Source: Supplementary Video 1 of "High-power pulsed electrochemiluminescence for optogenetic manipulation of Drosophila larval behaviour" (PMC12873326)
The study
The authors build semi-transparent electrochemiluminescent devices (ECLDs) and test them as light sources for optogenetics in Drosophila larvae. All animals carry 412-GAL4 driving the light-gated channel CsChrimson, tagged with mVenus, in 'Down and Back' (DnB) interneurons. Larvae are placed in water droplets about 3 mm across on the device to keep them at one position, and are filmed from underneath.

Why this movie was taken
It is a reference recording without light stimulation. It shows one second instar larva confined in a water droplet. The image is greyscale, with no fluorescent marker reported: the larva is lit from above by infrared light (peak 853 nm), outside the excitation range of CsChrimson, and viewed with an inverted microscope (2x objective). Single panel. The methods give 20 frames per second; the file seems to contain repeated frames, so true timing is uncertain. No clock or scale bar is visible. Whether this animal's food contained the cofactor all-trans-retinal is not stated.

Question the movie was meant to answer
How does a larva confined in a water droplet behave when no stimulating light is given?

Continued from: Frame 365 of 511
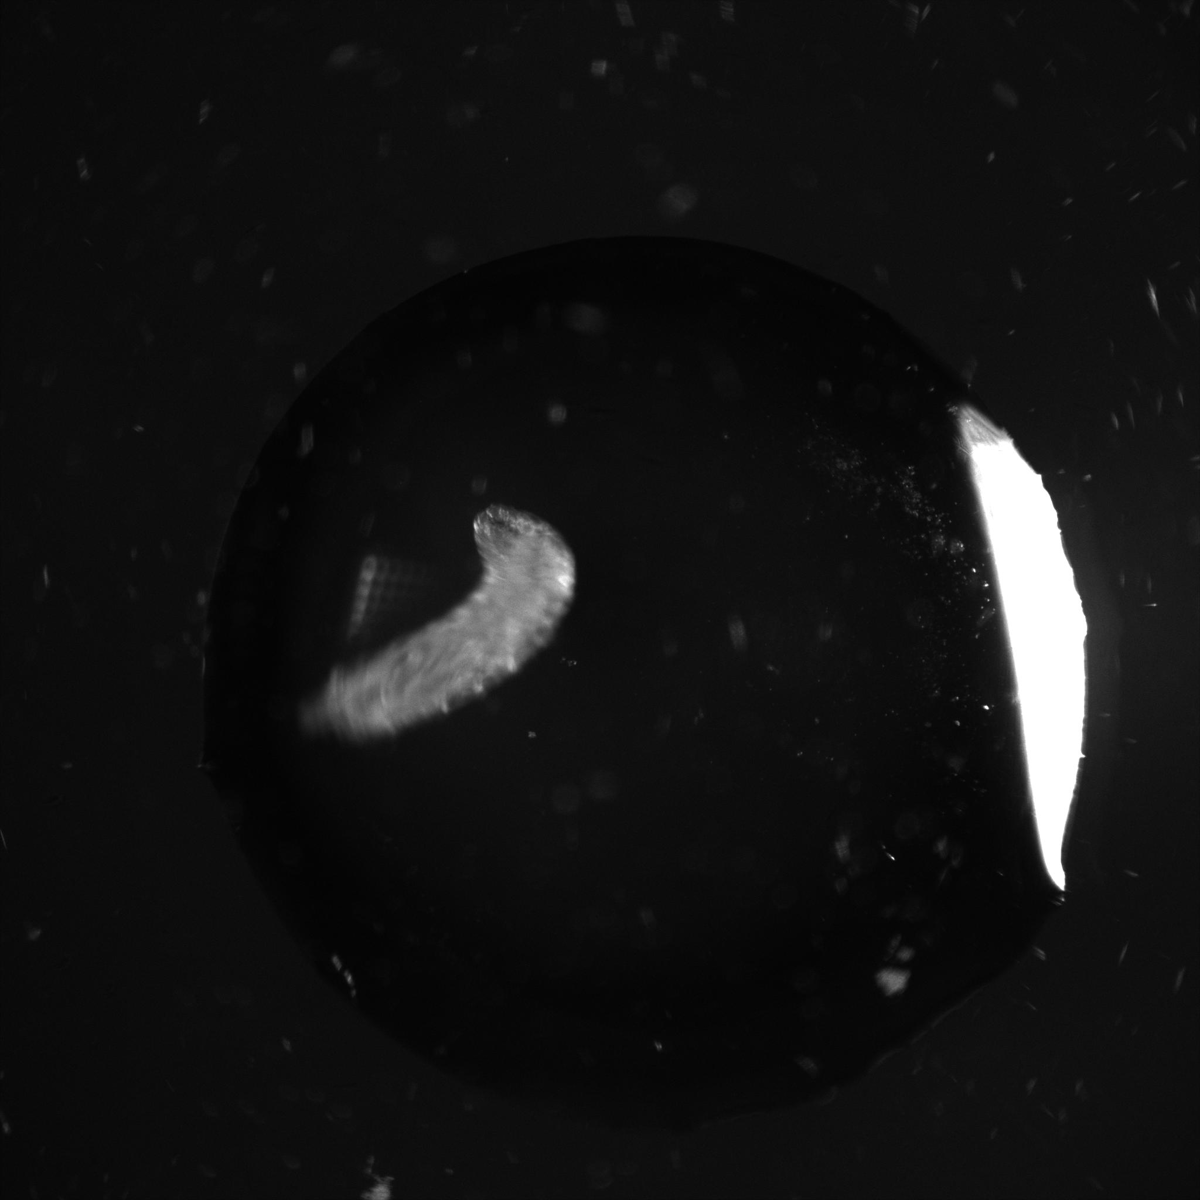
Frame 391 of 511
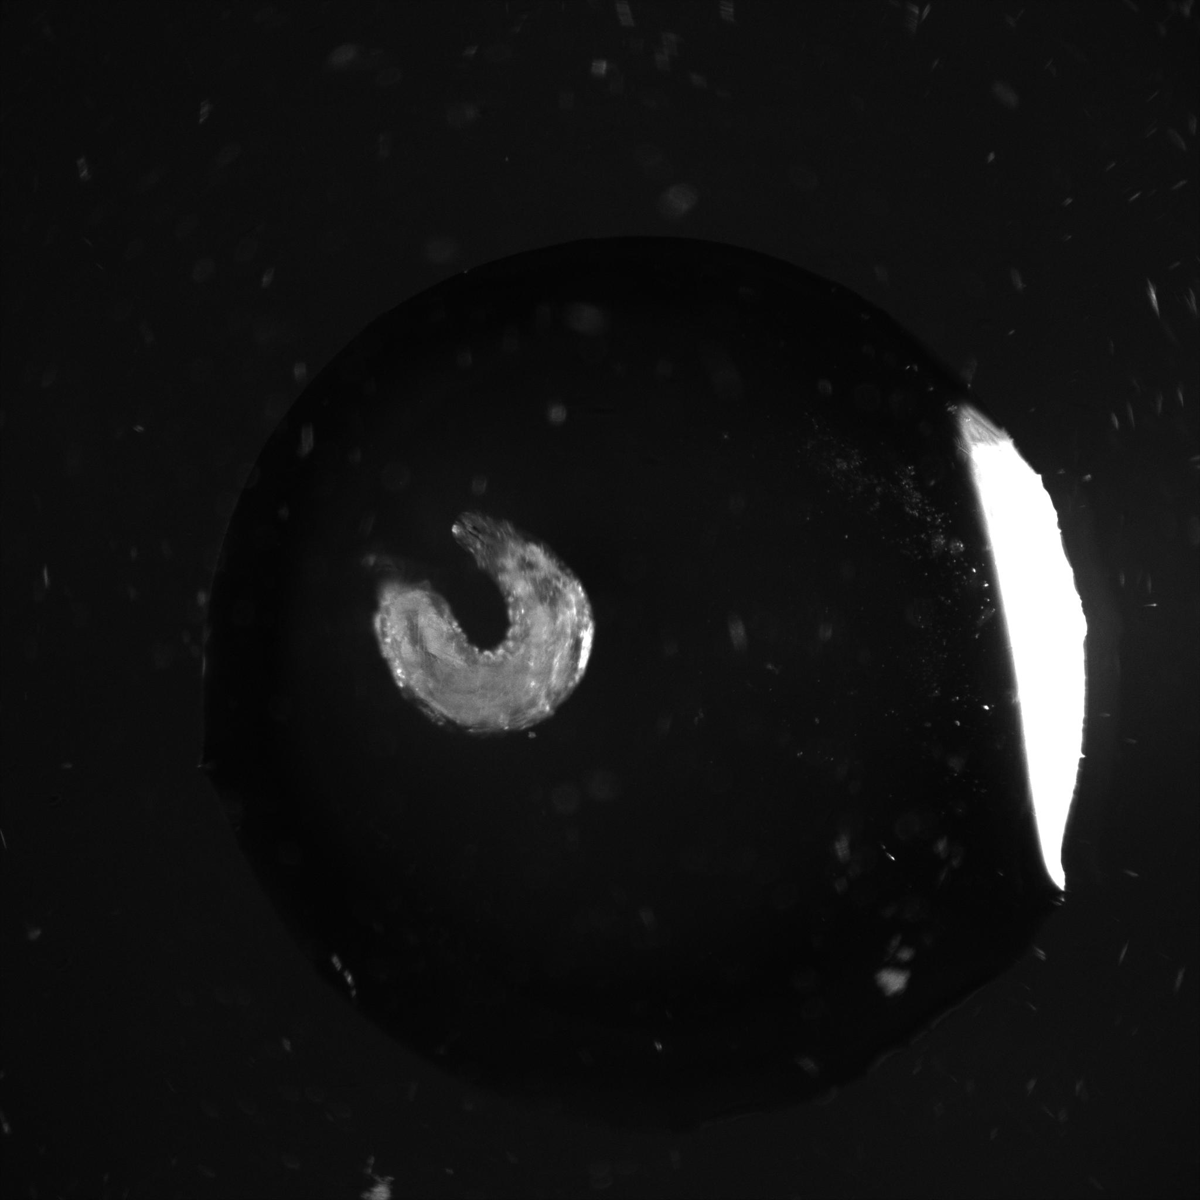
The larva turns its front hook into a deep, almost U-shaped C-bend, and curvature reaches the rear last. The rear swings inward quickly at first while still fairly straight, then curls more slowly as the bend tightens. I called the hook less clearly a head-to-tail wave; its continuation now looks more like one, probably as one-sided contraction recruits trunk and rear segments after an initial passive swing.

The concave side becomes finely scalloped as the bend deepens, so compression of the cuticle probably does add to the segmental folds. The blunt front slides out early as a slim, translucent cone, and the midline lengthens by roughly a fifth, so the head and front segments re-extend while the body bends: muscles on the stretched side have probably relaxed. Two dark rods meet a pair of bright points at the tip of the cone, fitting the mouth hooks and sensory lobes seen face on. The larva therefore shows a dorsal or ventral face, and this deep bend is probably sideways.

Finally, the front begins to open outward while the rear stays curled, perhaps the start of front-first release. This strong C-bend again arises without stimulating light, and no complete roll is visible.

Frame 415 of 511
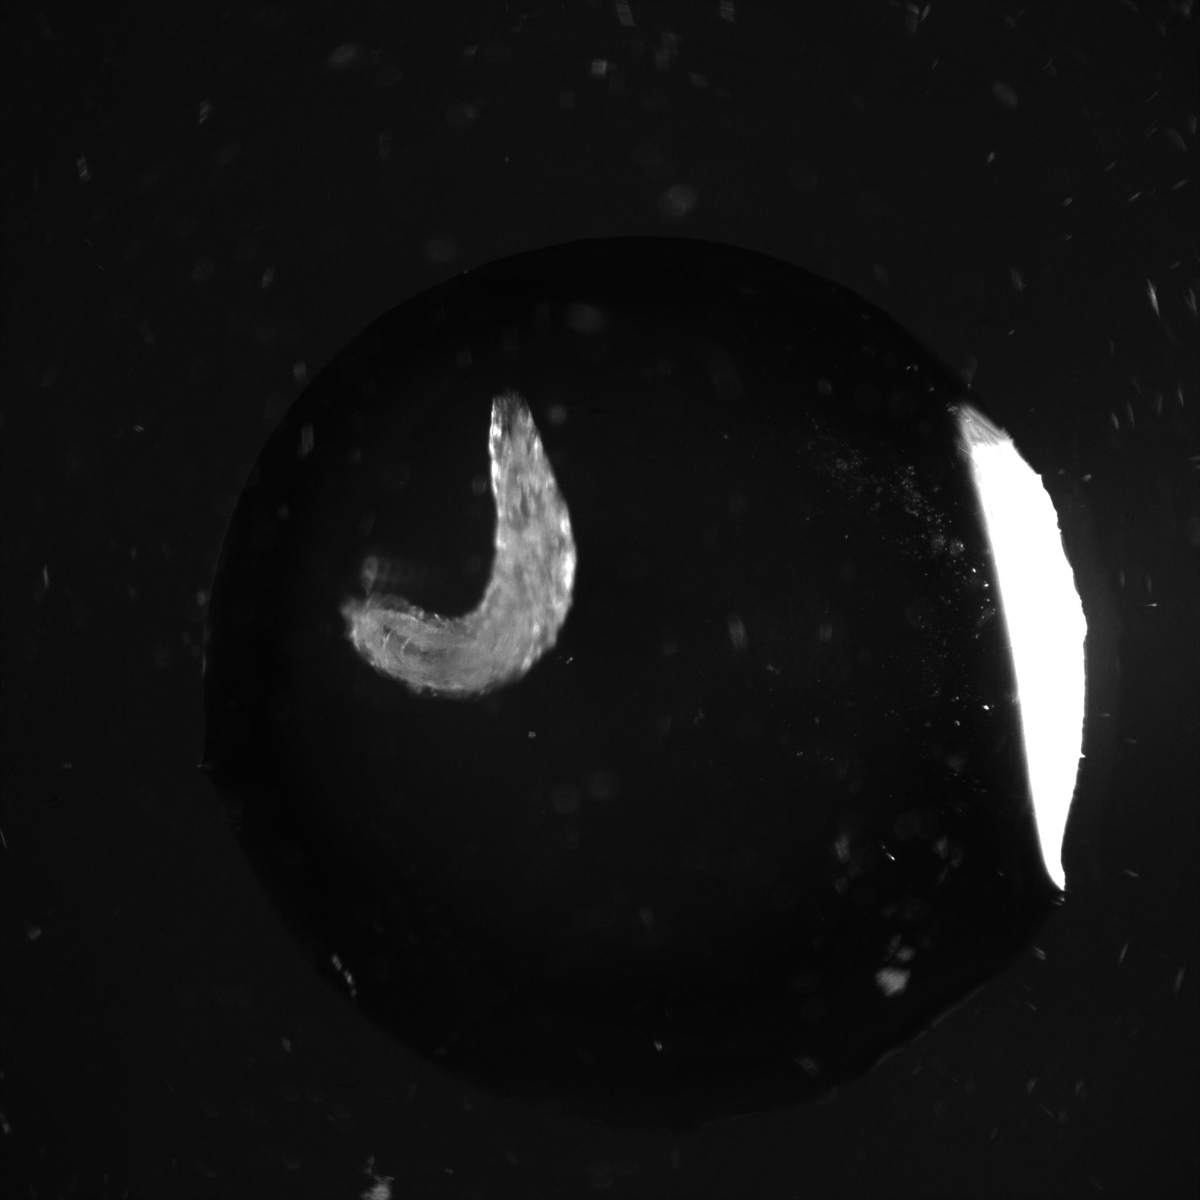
The larva releases its C-bend front-first, confirming that the outward easing of the head end was the start of release. That end swings out steadily, and the front half becomes nearly straight while the remaining curvature sits in the rear half, leaving a J shape. The tail opens more slowly, turning outward mainly in the later part. One-sided contraction is probably fading first in the front segments and persisting behind them, as in one earlier release, although elastic recoil could also open the body.

The midline lengthens by roughly a tenth, suggesting that relaxing longitudinal muscles let internal fluid re-extend the segments. The fine scallops of the concave side largely smooth out as the bend opens, supporting a contribution from cuticle compression. Meanwhile the head alternates between a translucent cone and a blunter, brighter end, probably by small telescoping movements. The bright line on the convex side disappears, permitting slight twist, but no complete roll is visible. Fine curved lines near the tail are probably tracheae.

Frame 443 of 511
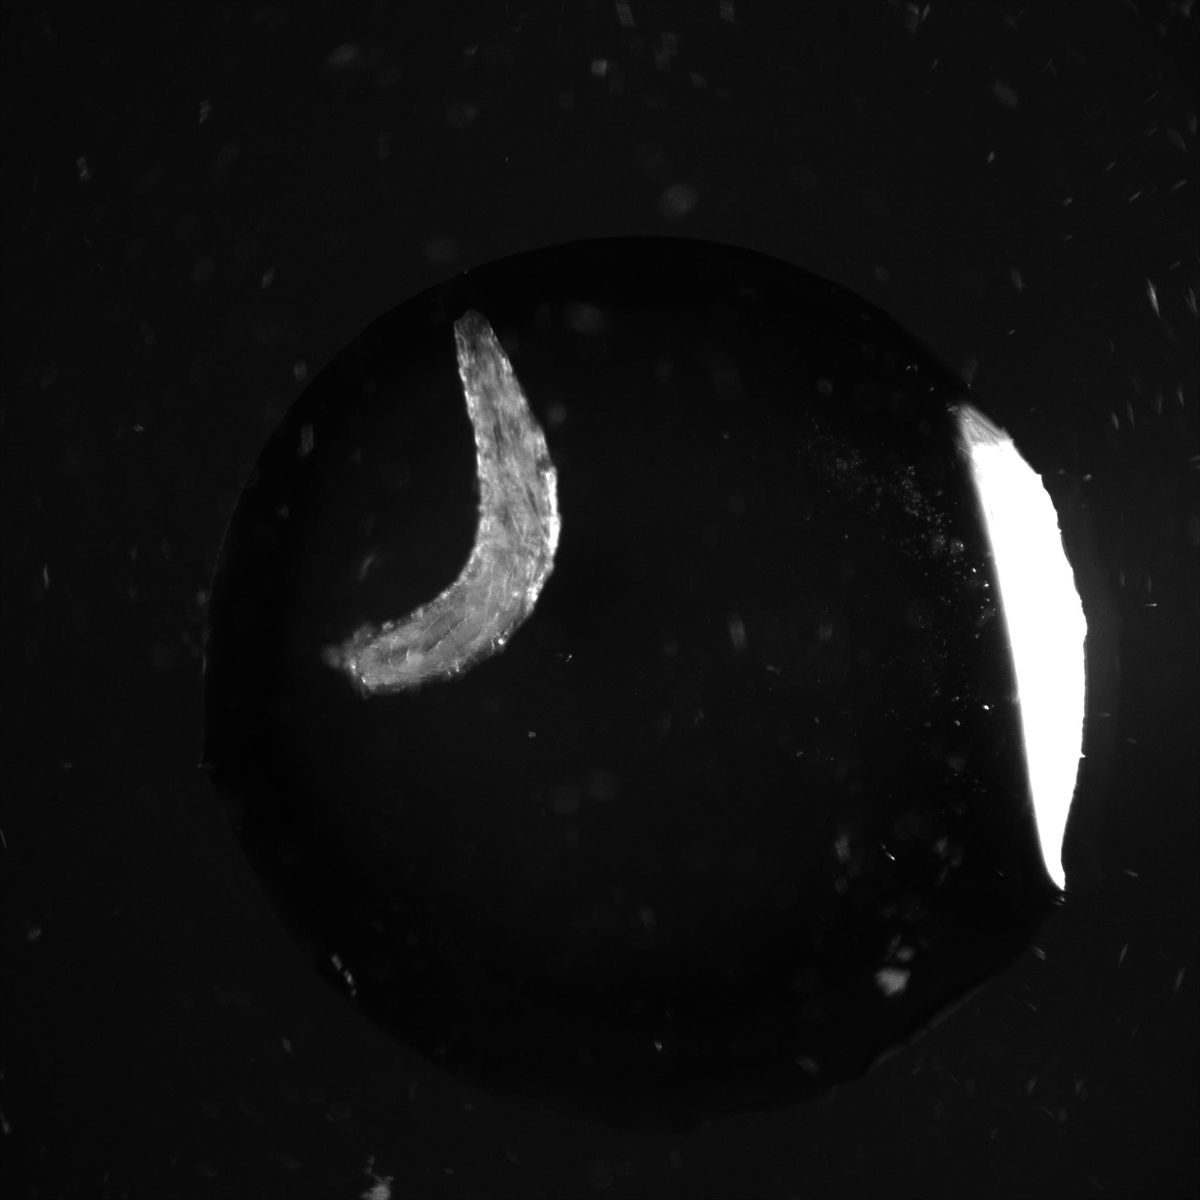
The larva finishes releasing its J-shaped bend, then makes a new head-led bend to the same side, so again successive bends need not alternate. The tail swings outward quickly while the body shortens and the head becomes blunt. After a moment in a shallow bow, the head flexes inward and mid-body bows out. The front then swings outward, leaving most curvature in mid-body and rear. One-sided contraction has probably moved from front to rear segments, much as in earlier front-first releases.

The midline lengthens by about a fifth from its shortest state and the front narrows to a translucent cone, so relaxing longitudinal muscles probably let internal fluid extend the segments while bending continues. Longitudinal lines appear along the convex flank and then fade, fitting tracheal trunks brought into view by slight twist or focus. The spiracles protrude again as a small knob at the tail. No complete roll is visible.

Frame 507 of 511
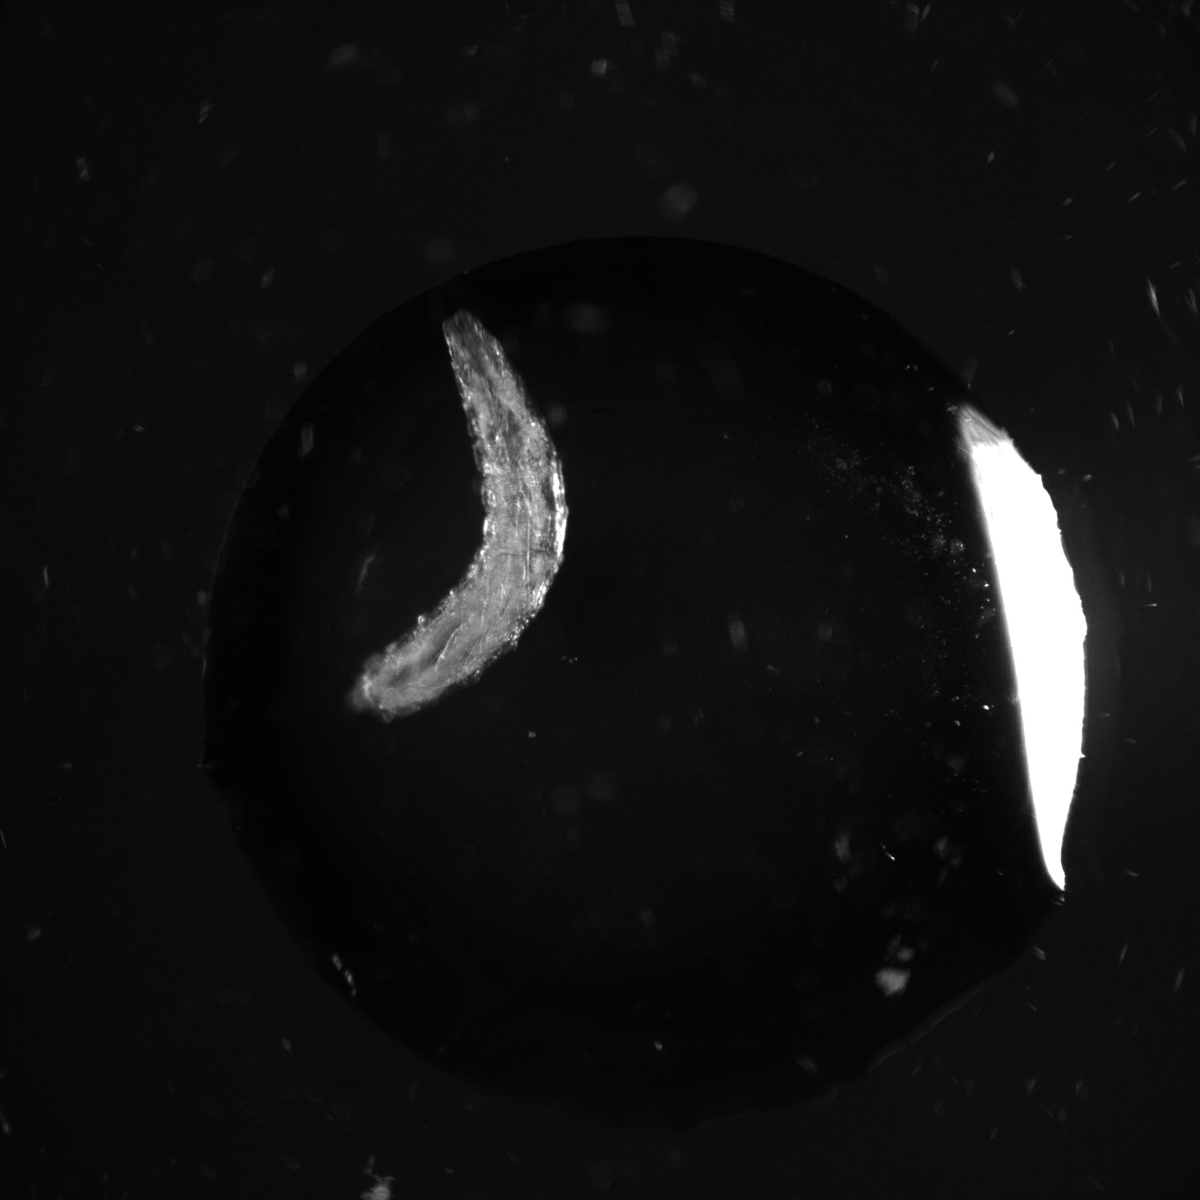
The larva now holds a shallow C-bend and only rocks it gently, the longest sustained curve so far: over 60 frames, or about 3 s if the stated 20 frames per second applies. Steady contraction in trunk muscles on the concave side probably maintains the bow, while small changes in tone move the ends. The tail opens outward, then drifts back in. The head also dips inward, then swings out while the rear is still drawn in. Finally the rear reopens and the head flexes in again. This resembles a weak front-to-rear repeat of the earlier bending, though slight rotation of the whole body in water contributes.

My emphasis on brief bends was too broad: without stimulating light, this larva can also sustain a moderate C, so posture duration alone does not indicate CsChrimson activation. Fine longitudinal and transverse lines in the trunk fit tracheae, and the spiracles stay visible as a small knob at the tail. No complete roll is visible.

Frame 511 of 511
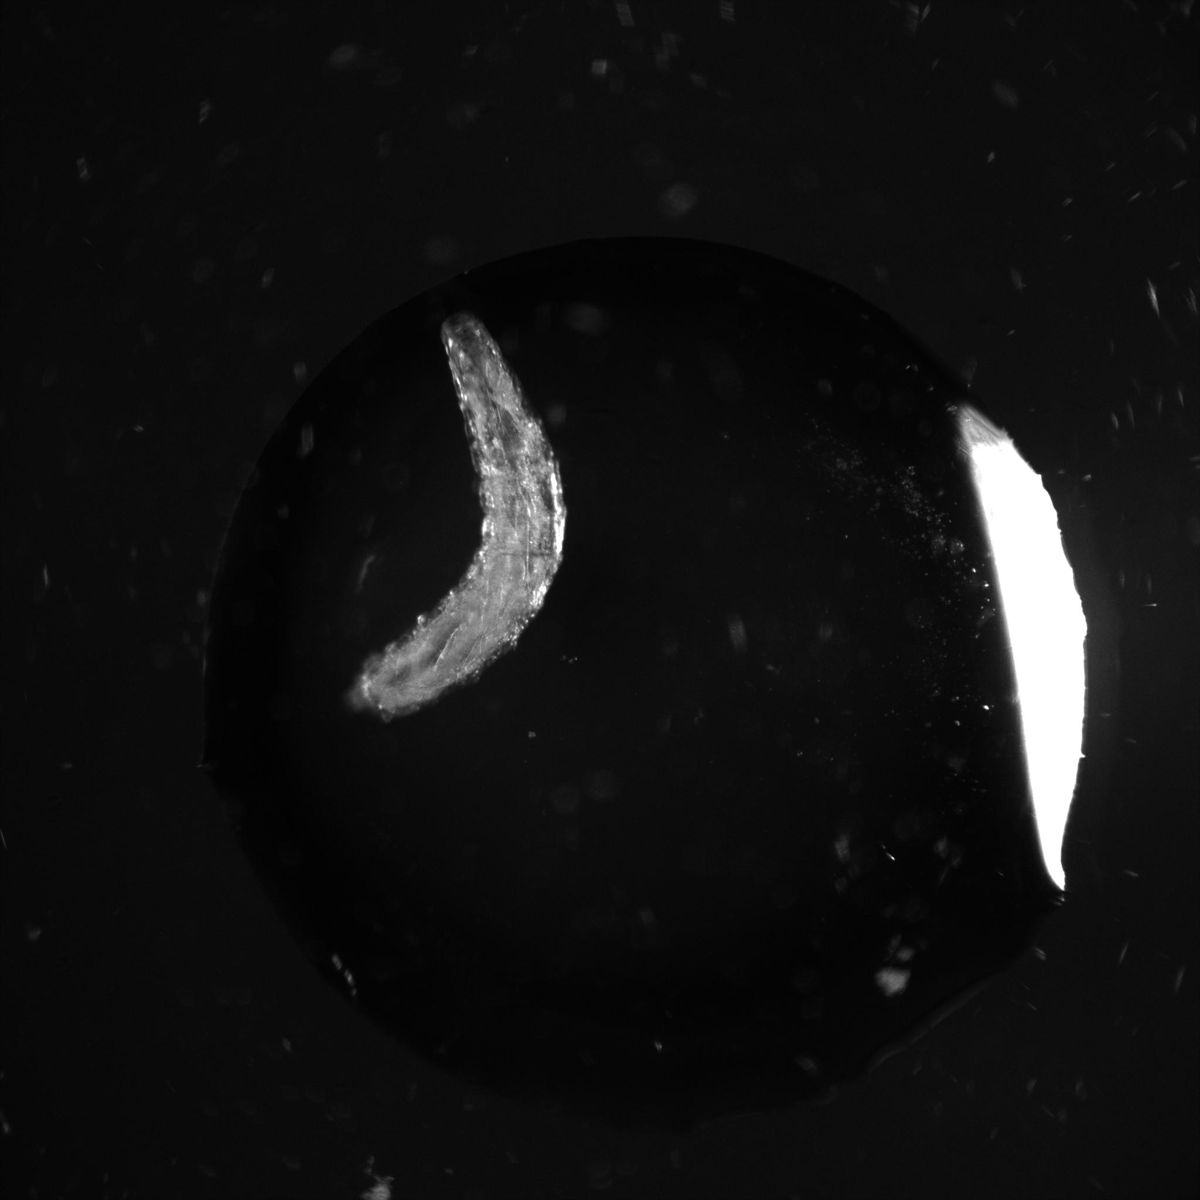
The larva keeps its shallow C-bend to the end of the recording. Trunk curvature, body length and the position of the tail hardly change, so sustained tone in the concave-side muscles probably still holds the bow, with little need for new contraction. The only gradual change is at the head, whose squared tip becomes rounder and draws in very slightly, probably by a small retraction of the front segments, although a slight tilt or focus change could look the same. Unchanged trunk lines argue against twisting here.

The recording therefore ends in a held posture rather than rest in a straight one. Across the movie, this unstimulated larva bent to both flanks and probably toward the belly, often deeply, and sometimes held a curve. It turned about its long axis by up to about half a turn, but never visibly completed a roll. For this one animal, a C-bend alone, or even a partial turn, would be weak evidence of CsChrimson activation; a change in frequency, duration or progression to full rolling would say more.

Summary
The larva moves by contracting segmental body wall muscles against fluid-filled tissue. Contraction on one face bends it, contraction all round probably shortens it, and relaxation lets fluid pressure and cuticle re-extend it. Head and tail can be told apart: mouth hooks show in the slim end, and paired spiracle tubes in the blunt end (about frames 84–87, 187, 219, 376–386). After a quiet, straight start, the larva made two bends that began at its tail and travelled toward its head (frames 1–129), with small repeated head hooks between them. Further head casts grew into a C-bend (about 129–177), which unwound by 197. A rapid counter-bend (199) deepened into a C (209) and then a near-U, before front-first release by 257. Further bends, stretches and retractions followed to 361, when the body was about a third shorter than at full stretch. A front hook (365) became another near-U (391), which opened by 415. The larva bent again to the same side by 443 and held a shallow, gently rocking C to 511. It also turned about its long axis: the spiracles crossed from one edge of the body to the other between about 65 and 167, nearly half a turn, and swung back and forth in smaller turns later.

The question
Without stimulating light, this larva stays in the droplet and bends actively in repeated bouts. It also shifts its centre by about a third of the droplet's width, roughly 1 mm, mostly toward its head end. It bends to both flanks (87–129) and probably toward the belly (27–65, 167–187), often deeply (167–177, 209–240, 376–391), straightens or stretches between bouts, and ends in a held shallow C (about 443–511). It turns partly about its long axis, but no complete roll is visible. The movie clearly answers the question for this animal, but only partly for larvae in general. It shows one individual and its retinal status is unknown. At the stated 20 frames per second it lasts about 25 s; neighbouring frames are never identical, but no clock confirms the rate. The paper's recording of a first instar larva without light also shows deep C-bends, so they are not peculiar to this animal. What DnB activation adds must come from a counted comparison with the stimulated trials.

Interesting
1. Bends start at either end: tail-first early (1–129), mostly head-first later. This could mean that separate motor programs, resembling crawling waves and head sweeps, both operate in water. Confidence is high for opposite starting ends, low for the programs. Calcium imaging of motor neurons along the nerve cord would test it.

2. Bending and body length vary separately: the larva sometimes lengthens while bending (277–303, 365–391, 422–443), but shortens during other bends (167–177, 338–351). Relaxation of the stretched side may be controlled separately from contraction of the other. Confidence is moderate, because tilt alters apparent length. Two-view filming with muscle calcium imaging would test it.

3. Bending and turning about the long axis go together, so a bend's direction in the image is not its side of the body. The C at 167–187 has the dorsal spiracles on its outer edge and the mouthparts in profile, so it is probably ventral, whereas the near-U bends at 219 and 386 show paired mouth hooks and are probably sideways. In other work, evoked rolling is driven by muscle activity travelling around the body, usually starting from ventral flexion (PMC13615696). The partial turns here could be weak use of that pattern, self-righting, or passive rotation in water. Confidence is high for the turning, low for its cause. Larvae with one flank marked, with and without DnB silencing, would separate these.

